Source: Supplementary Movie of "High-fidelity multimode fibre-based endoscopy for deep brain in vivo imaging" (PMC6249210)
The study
The authors build a fluorescence endoscope from one hair-thin multimode optical fibre. A micromirror device shapes 532 nm laser light so that a focus scans just beyond the fibre tip. They test it in the brains of anaesthetised, head-fixed adult mice.

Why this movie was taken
It shows live recordings made as the fibre is lowered through a craniotomy over the primary visual cortex, so the view can change as the tip advances. tdTomato (shown in grey; bright is more signal) labels a subpopulation of inhibitory neurons, somatostatin or VIP cells; the line used in each panel is not stated. Blood cells are not labelled. Seven circular panels, each 50 µm across: top row, three labelled neuronal somata; middle row, three labelled neuronal processes (axons and dendrites); bottom left, one labelled hemorrhage (blood cells). Printed depth 0.2-1.4 mm; the region for each panel is not given. Recorded at 3.5 frames/s, displayed at 14 frames/s (4x speed). No clock. Concentric ripples can arise from the fibre optics.

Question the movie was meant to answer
What structures and changes over time can be made out through the fibre in living brain, and how clearly?

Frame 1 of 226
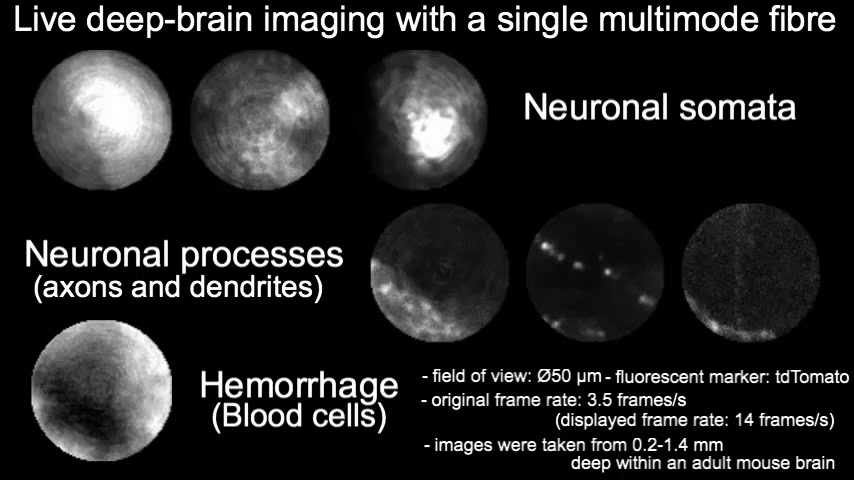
The cells on view are inhibitory interneurons, somatostatin or VIP type, which restrain their neighbours through GABA released from axonal boutons, while their dendrites collect input. tdTomato fills their cytoplasm, so it reports where these cells are and what shape they have, not whether they are firing. Mouse visual cortex is a little under 1 mm thick, so the deepest recordings probably lie below it. The experiment asks how much of this anatomy a fibre can resolve as it pushes through living tissue, and what its passage does to vessels.

At the start, one neuron shows a compact, intensely filled body roughly 15-20 µm across, a plausible soma. The other two soma fields hold a broad glow and uneven patches without clear cell borders, probably labelled cells outside the focal plane. Among the processes, one field has a row of bright spots about 7-16 µm apart, probably varicosities along an axon, though a dendrite weaving through focus could look similar. The other two fields have labelled neurites mainly at one margin.

In the hemorrhage, a dark area lies against diffuse fluorescence. Red cells are unlabelled and haemoglobin absorbs 532 nm light, so pooled blood could cast this shadow, but so could uneven excitation across the fibre's view; no individual cells are distinguishable yet.

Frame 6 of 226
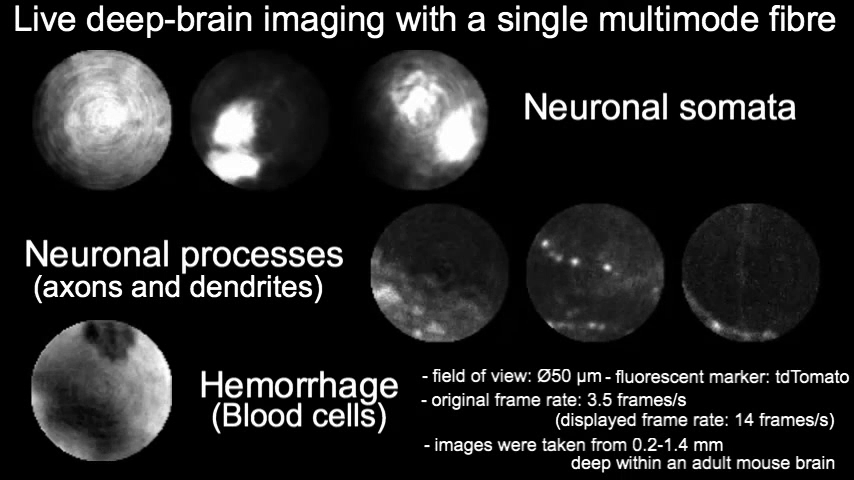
Over about 1.4 s of tissue time, new interneuron bodies come into view far faster than neurons migrate or make tdTomato, so the fibre tip and tissue are probably moving relative to each other. In the second soma field, the patchy glow gives way to a compact body, then to two intensely filled masses split by a narrow dark gap. These could be two touching somata, or one cell crossed by an unlabelled structure such as a capillary. In the third field, the first soma shifts roughly 8-10 µm toward the margin while a second, mottled body about 15 µm wide brightens beside it.

The beaded neurite largely holds its place, with spots in register, which modestly favours fixed varicosities over a dendrite weaving through focus.

In the hemorrhage, a dark, lobed clump about 15-20 µm wide enters at the margin within the last two frames. Mouse red cells are about 6 µm across, so it is plausibly a small group of them, absorbing the light.

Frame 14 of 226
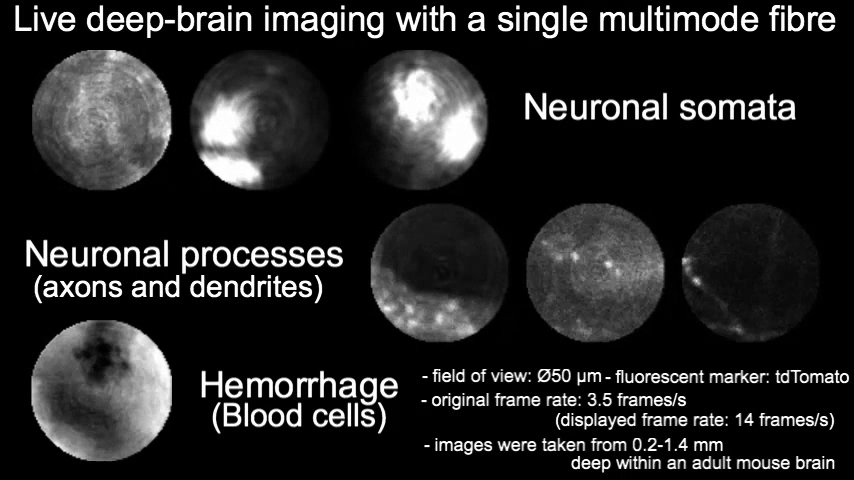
Red cells in the hemorrhage now begin to separate from their clump. Over about 2.3 s the dark mass extends roughly 5 µm further inward, and its edge breaks into rounded dark spots about 4-6 µm across, close to the size of a mouse red cell. This strengthens the reading of haemoglobin-absorbing cells, probably carried slowly in leaked blood rather than by capillary flow.

The beaded neurite dims while its two main spots stay in place and the surrounding haze rises, so it is probably slipping out of focus. In the third process field, a beaded neurite about 30 µm long comes in obliquely from the margin within one frame (about 0.3 s), and a faint vertical strand in the same view jumps with it by about 7-8 µm. Neurites do not grow that fast or step in unison, so tissue and fibre tip probably shifted sideways. In the first process field, patchy label sharpens into a cluster of spots, perhaps varicosities or cross-cut processes.

The paired bodies and their dark gap persist, favouring a real unlabelled boundary. The first soma field only fades, with no cell resolved.

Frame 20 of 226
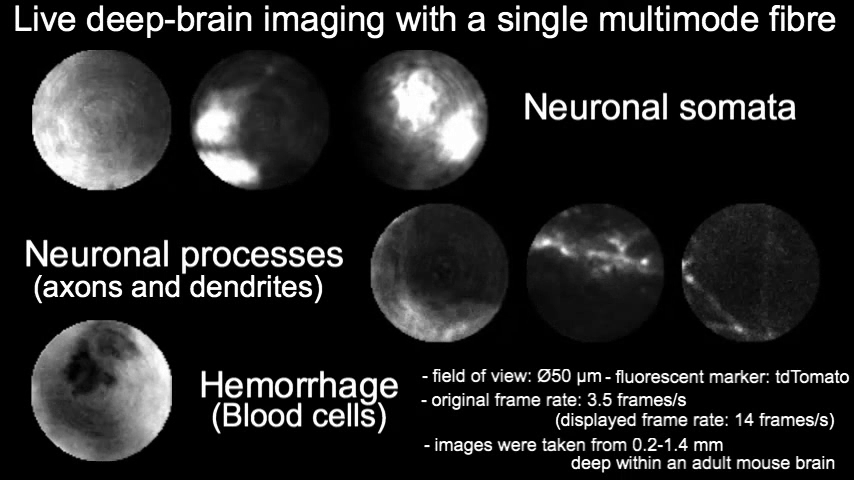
A branched, beaded neurite comes sharply into focus in the middle process field, spanning about 40 µm. The earlier spots dissolve into a hazy band, then within one frame (about 0.3 s) a continuous process appears with bright swellings and short side branches. Growth cannot be that fast, so the fibre tip probably reached its plane. It lies only a few micrometres from the old spots, so it may be the same neurite or a neighbour. The swellings suggest an axon with boutons, but a beaded interneuron dendrite remains possible. The haze falls as it brightens, perhaps partly through display scaling, so brightness does not measure tdTomato content.

The neighbouring cluster of spots blurs away, while the oblique neurite dims and recovers in place, which fits a small focus wobble. In the first soma field, a one-sided glow at the end may announce a labelled cell.

The red cell clump drifts roughly 3-5 µm, mostly in the last three frames, and partly rearranges, consistent with loose cells in slow leaked blood.

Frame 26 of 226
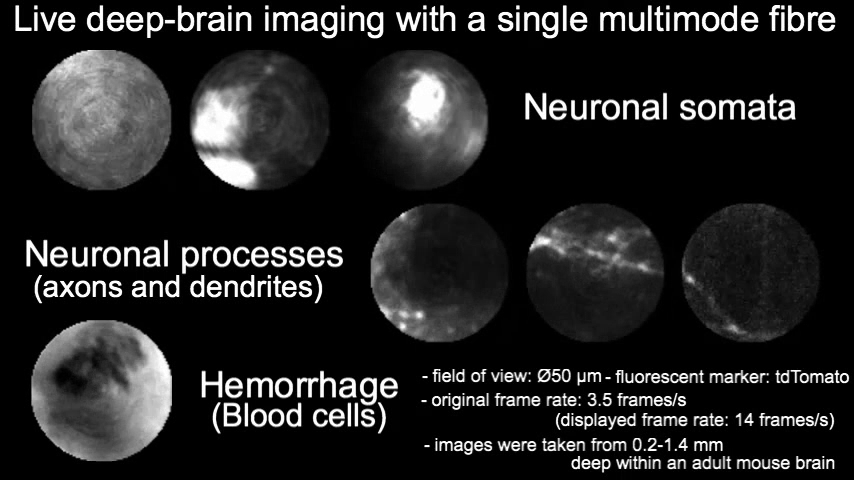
Two interneurons that shared the third soma field prove to lie at different depths. Over about 1.7 s the marginal body fades nearly in place, while its neighbour condenses into one mottled soma roughly 14 by 17 µm, shifting only a few micrometres. The imaged plane has probably moved between them; neither cell is likely to have lost tdTomato.

In the second field, the upper body broadens inward to a tapered shoulder, possibly the base of a dendrite, and the dark gap still holds. The one-sided glow in the first field evens out without resolving a soma, so my hint of an arriving cell is not borne out here.

The branched neurite resolves into a straighter main process, with a fainter strand beside it. Some apparent side branches may therefore be a separate, overlapping neurite. Clustered spots also sharpen again from haze in the first process field.

The red cell clump spreads sideways and opens bright gaps. This internal rearrangement favours loose cells over a rigid clot.

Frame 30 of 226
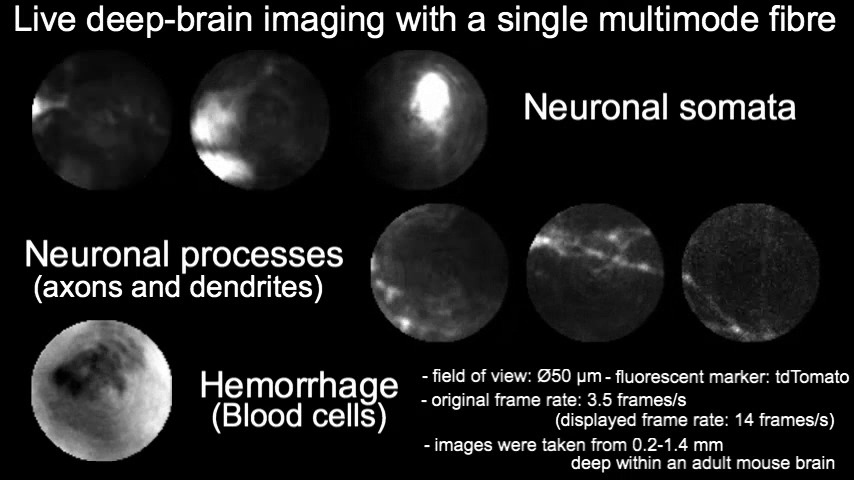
A labelled interneuron probably now reaches the edge of the first soma field. After a nearly featureless glow, the view streaks for one frame, then clears to a bright, tapering structure reaching about 12 µm in from the margin. A faint, broken thread lies opposite. The taper suggests a dendrite leaving a soma just out of view, but could be a thick process alone. Arrival within about 0.6 s, with streaking as if from movement during the scan, points to a jump of the tip relative to tissue.

In the third field, the remaining soma sharpens into a smooth oval about 11 by 17 µm with a faint tail, perhaps a proximal dendrite, as its neighbour disappears. The paired bodies only dim slightly.

The clustered varicosities give way to an oblique row, so another plane is probably in focus. The branched neurite holds still, which fits stable adult wiring.

The red cell clump thins on one side, suggesting continued dispersal or cells leaving focus.

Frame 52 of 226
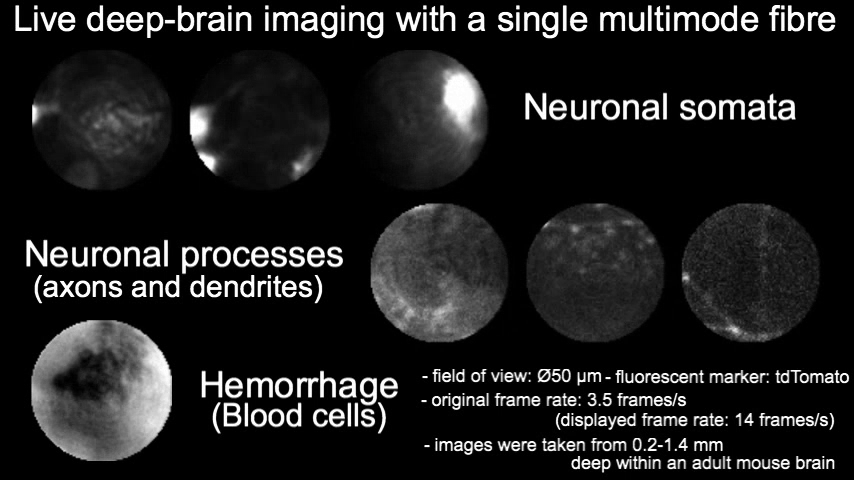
The interneuron bodies slide toward the margins while keeping their shapes, as expected if tissue moves past the tip. In the third field, the soma and its faint tail hold nearly still for about 4 s, then move roughly 7-8 µm toward the margin in the last 2 s. In the second, the paired bodies retreat about 9 µm to one edge as a small labelled structure enters opposite and moves the same way, so the tissue is probably shifting sideways. The pair stay separate, but the edge of the view now clips both, so the slightly wider gap cannot tell two bodies from one cell crossed by a capillary.

The branched neurite fades over about 3 s and leaves scattered spots, probably boutons or cross-cut neurites in another plane. The oblique row in the first process field becomes a mesh-like band, then haze. Faint texture in the first soma field could be fine neuropil or optical speckle.

The red cell clump stays put and its gaps partly close, which weakens my suggestion of continued dispersal: these cells are probably nearly stagnant.

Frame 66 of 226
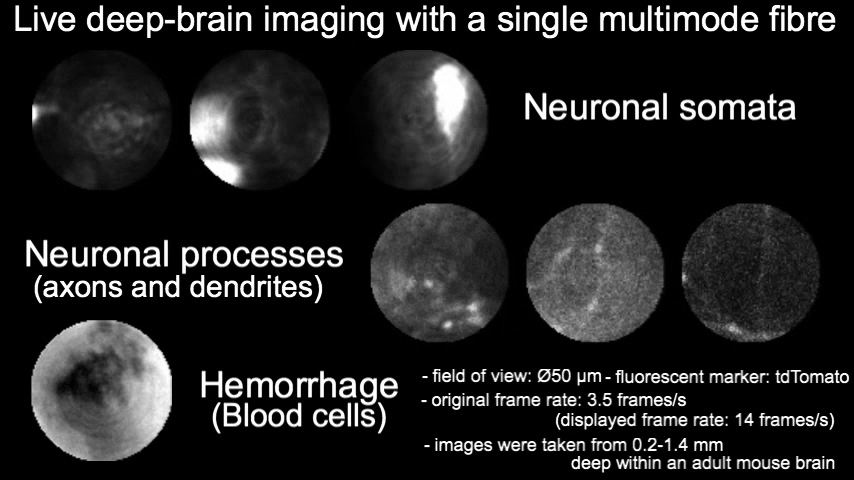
Two interneuron fields now reverse their drift, so the same cells return instead of new ones arriving. In the third soma field, the body presses against the margin for about 2 s, then comes back roughly 8 µm over the next 2 s with a tapering extension, plausibly the base of a dendrite. In the second, the paired bodies re-enter, still separated by the dark gap, as the small opposite structure leaves. This supports sideways movement between tissue and tip. It is slower than a typical heartbeat or breath, so tissue relaxation or fibre motion is likelier.

In the middle process field, scattered spots fade and, within about a second, two thin neurites emerge, one curving for about 40 µm with bright swellings. They are probably beaded axons in another plane. In the first, haze resolves into bright spots and, briefly, a curved strand near the margin.

The red cell clump barely moves, again favouring stagnant blood. The first soma and third process fields are essentially unchanged.

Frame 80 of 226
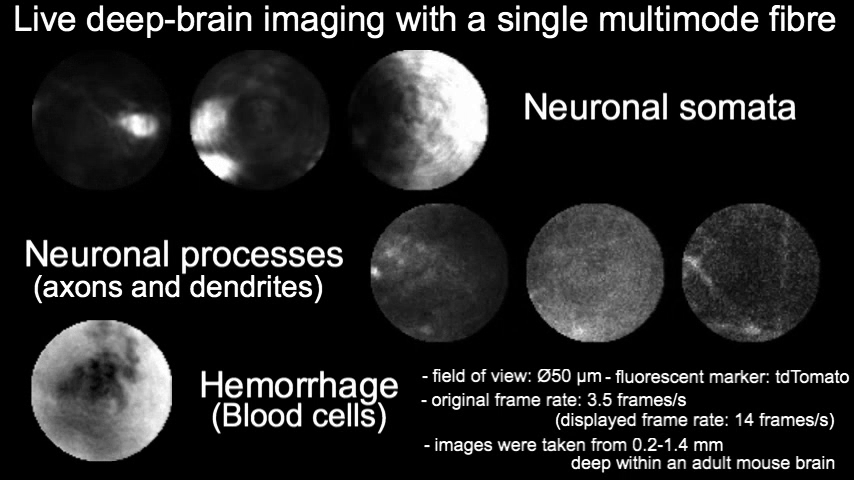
In the first soma field, a labelled interneuron becomes clear as a compact body about 14 by 9 µm, with a thin process tapering away that is probably a dendrite. It condenses from a patchy haze within about 0.6 s, which fits arrival at the focal plane. The texture I attributed to neuropil or speckle was therefore probably, at least in part, defocused light from this cell.

In the third field, the soma's outline becomes ragged, then within about 1 s a saturating glow fills half the view. A labelled cell very close to the tip but out of focus could do this; leakage from a damaged cell is possible but unproven. The paired bodies only sway at the margin.

The two thin neurites vanish into haze within about 0.6 s. In the third process field, the oblique neurite and the faint vertical strand jump together by about 5-6 µm within two frames, which carries more of the oblique one into view. That is a second sideways step of the same wiring past the tip, not remodelling.

In the hemorrhage, the red cell clump shifts roughly 5 µm and reopens gaps between rounded cells, so "nearly stagnant" no longer holds: the cells remain loose.

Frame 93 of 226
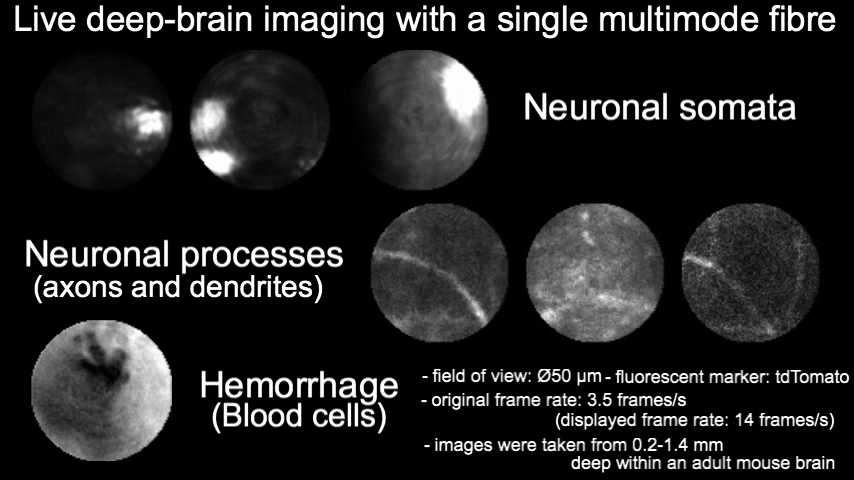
The smeared glow in the third soma field resolves into one interneuron. It condenses within about 0.6 s into a saturated body roughly 14 by 25 µm, possibly including the base of a dendrite, then slides about 9 µm toward the margin. This favours my defocused-cell reading over leakage from a damaged cell. In the first field, the soma breaks into mottled lumps and loses its thin process as it nears the edge, probably by leaving focus rather than fragmenting. The paired bodies hold.

In the first process field, haze gives way over about 1.5 s to a continuous, curved neurite about 45 µm long. It lacks the regular swellings of earlier neurites, so a dendrite is plausible. A beaded strand emerges from even haze in the middle field. In the third, the oblique neurite runs right across the view as it and the vertical strand jump another 6 µm or so in one frame, the third step in the same direction. Repeated one-way steps suggest tissue slipping past the tip.

The red cell clump loses its inner part within about 0.6 s, then stays nearly still: cells moved away or left focus in a brief step.

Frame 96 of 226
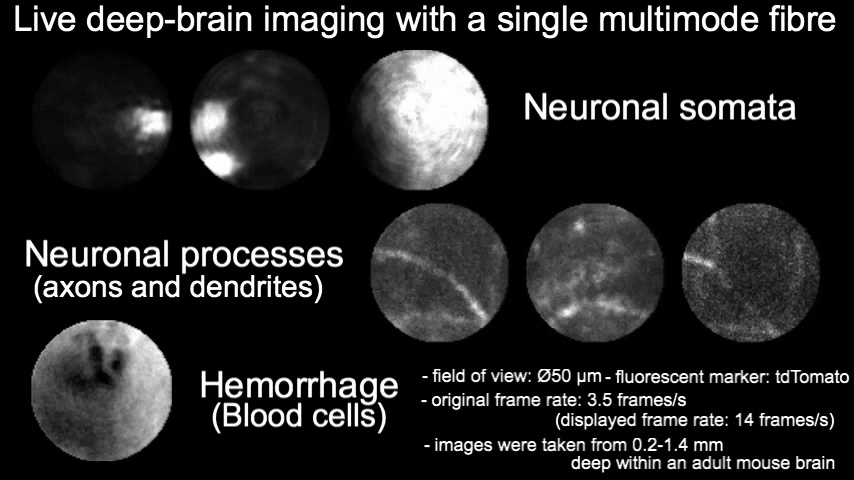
In the third soma field, the interneuron loses its outline within one frame (about 0.3 s), and tdTomato glow fills most of the view, dimming only slightly afterwards. Cytoplasm leaking from a torn cell could spread light this way, but an earlier glow condensed back into a soma. A labelled cell pressed close to the tip and out of focus therefore remains likelier, and saturation hides any outline within it.

In the middle process field, the beaded strand persists while haze falls and a patchy second strand emerges obliquely beside it, probably a neighbouring neurite entering focus. The oblique neurite in the third field keeps only its marginal 12 µm or so, its far part having faded before and returned. The smooth, curved neurite and the other somata hold still.

The red cell clump first blurs, then resolves into two elongated dark bodies about 4-5 µm wide, separated by a bright gap. These are plausibly red cells seen edge-on or overlapping, which supports loose cells changing position or focus.

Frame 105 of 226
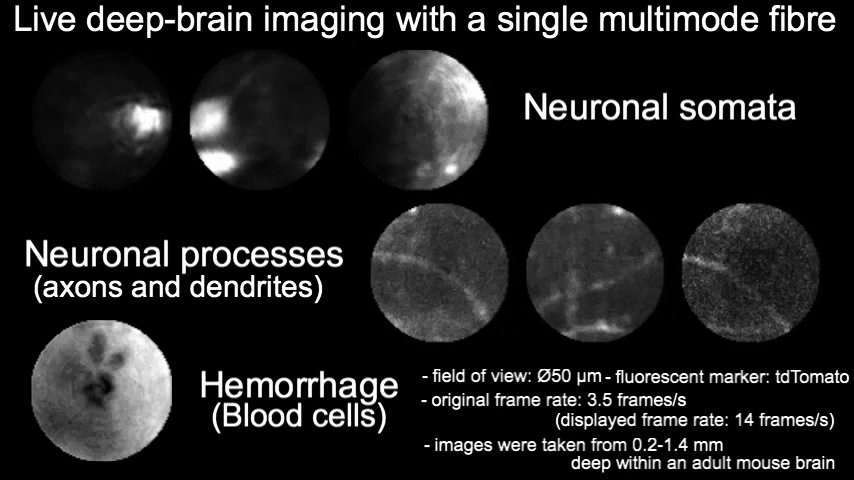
Red cells in the hemorrhage spread inward and open into a petal-like group, mostly over the last 0.6 s. Two rounded bodies about 5-8 µm across lie beside a darker, ring-like one. A pale centre is expected for a biconcave red cell seen face-on, but at about 11 µm this ring is too wide for one mouse cell; several cells around a gap, or a defocused cell, is likelier. The pair reported as edge-on was probably part of this loose cluster.

In the third soma field, the tdTomato glow waxes and wanes, then withdraws to the margin within about 2.5 s, leaving a small spot. Leaked cytoplasm would hardly rebrighten, so a labelled cell moving relative to the tip fits better.

In the middle process field, the patchy second strand becomes a straight oblique neurite about 40 µm long, crossed by a fainter strand, as the beaded one shifts about 8 µm toward the margin. Crossing need not mean contact. The third field's oblique neurite partly regains its far end, while the smooth neurite only dims.

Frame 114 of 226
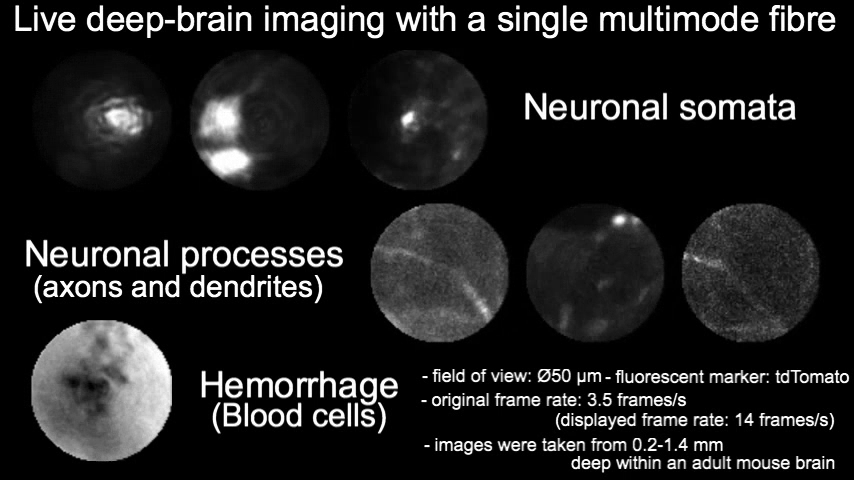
The smooth neurite in the first process field disappears and returns on the same curved path, so it has gone in and out of focus without any change in wiring. Its middle and far stretches fade over about 1 s, then recover over the next second or so.

In the third soma field, the tdTomato glow spreads again for about 1 s, so the withdrawal I described was only temporary. It then clears within about 1.5 s to leave one intense spot roughly 5 µm wide. That is small for a whole interneuron, so it may be a thick dendrite cut across or the cap of a soma. This argues further against leaked cytoplasm.

The first soma slides about 8 µm inward, with ripples probably added by the fibre. The paired bodies come about 4-5 µm back from the margin, still separate. In the middle process field, the crossing strands fade to scattered spots, probably as the plane leaves them.

The red cells lose their petal-like arrangement within about 0.6 s and become a ragged, blurrier group, supporting loose cells that shift and overlap.

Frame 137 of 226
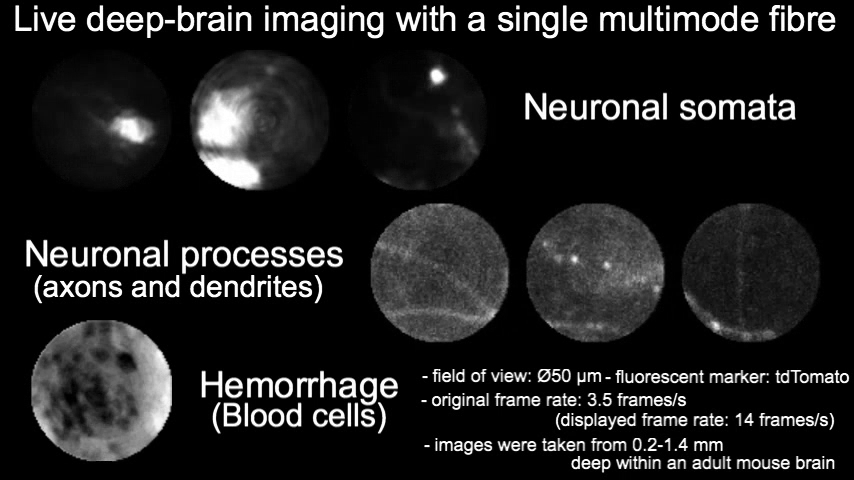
Red cells become individually visible in the hemorrhage. The ragged clump gives way within about 0.6 s to a crowd of rounded dark spots, mostly 3-5 µm across, with bright gaps between them, and these then sharpen. Mouse red cells measure about 5.5 µm across (PMC10891711), so single cells absorbing light fit if many are tilted or only their densest part shows. Either more blood moved in or the tip reached a cell-rich layer; fresh bleeding is not shown.

The first interneuron condenses from mottled lumps into a body about 13 by 8 µm with its thin process regained, confirming that it had left focus rather than fragmented. In the third field, the intense spot slides about 14 µm in the last 2.3 s with a thin process about 20 µm long trailing from it, so it probably belongs to a neurite.

A second neurite brightens below the smooth one, converging at the margin; branching or crossing is possible. In the middle field, two bright swellings drift about 16 µm in step, as displaced tissue would.

Three recordings then start again from their first frames: the paired bodies, the middle process field and, at the very end, the third process field. Their familiar views from here are replays, not fresh evidence that the wiring is stable.

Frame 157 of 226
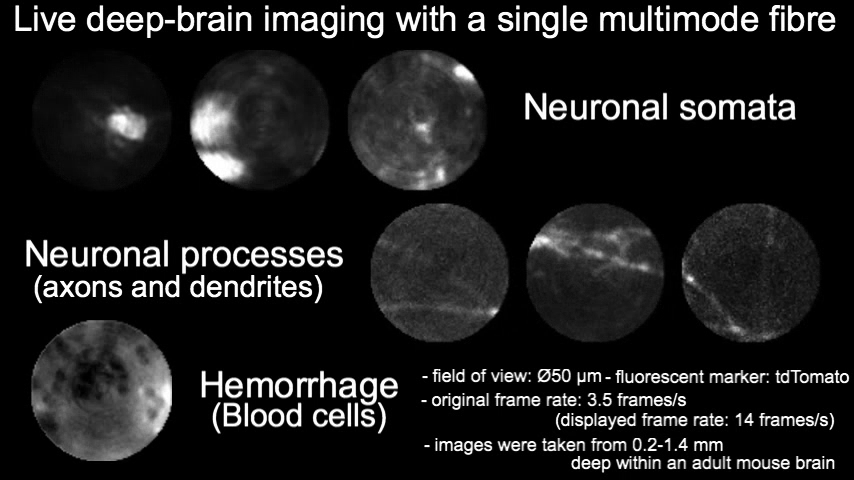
A labelled arbor comes into focus in the third soma field and is then carried past the tip. A wavy, branched neurite about 40 µm long appears within about 1.1 s as the original spot slips out at the margin, and a compact swelling, about 7 by 4 µm, lies on the neurite's path. That swelling then slides roughly 26 µm to the margin over about 4 s, trailing a thin process. It is too small for a whole interneuron, so it is probably a thick dendrite or the cap of a soma, moved with the tissue.

The red cells rearrange in two abrupt steps, each within one frame. The first turns the crowd into many small, sharply outlined dark spots, which hold for about 2 s. The second replaces them with a hazier view: a dark central patch about 15 µm wide, with scattered cells around it. Cells would hardly exchange places everywhere at once by flow, so a jump of the tip or focus is likely, and a cut in the recording cannot be excluded.

In the first process field, the upper strand fades while the lower persists, suggesting different depths. The first soma barely changes. The paired bodies and the other two process fields are repeating their opening seconds, so their shifts and sharpening add nothing new.

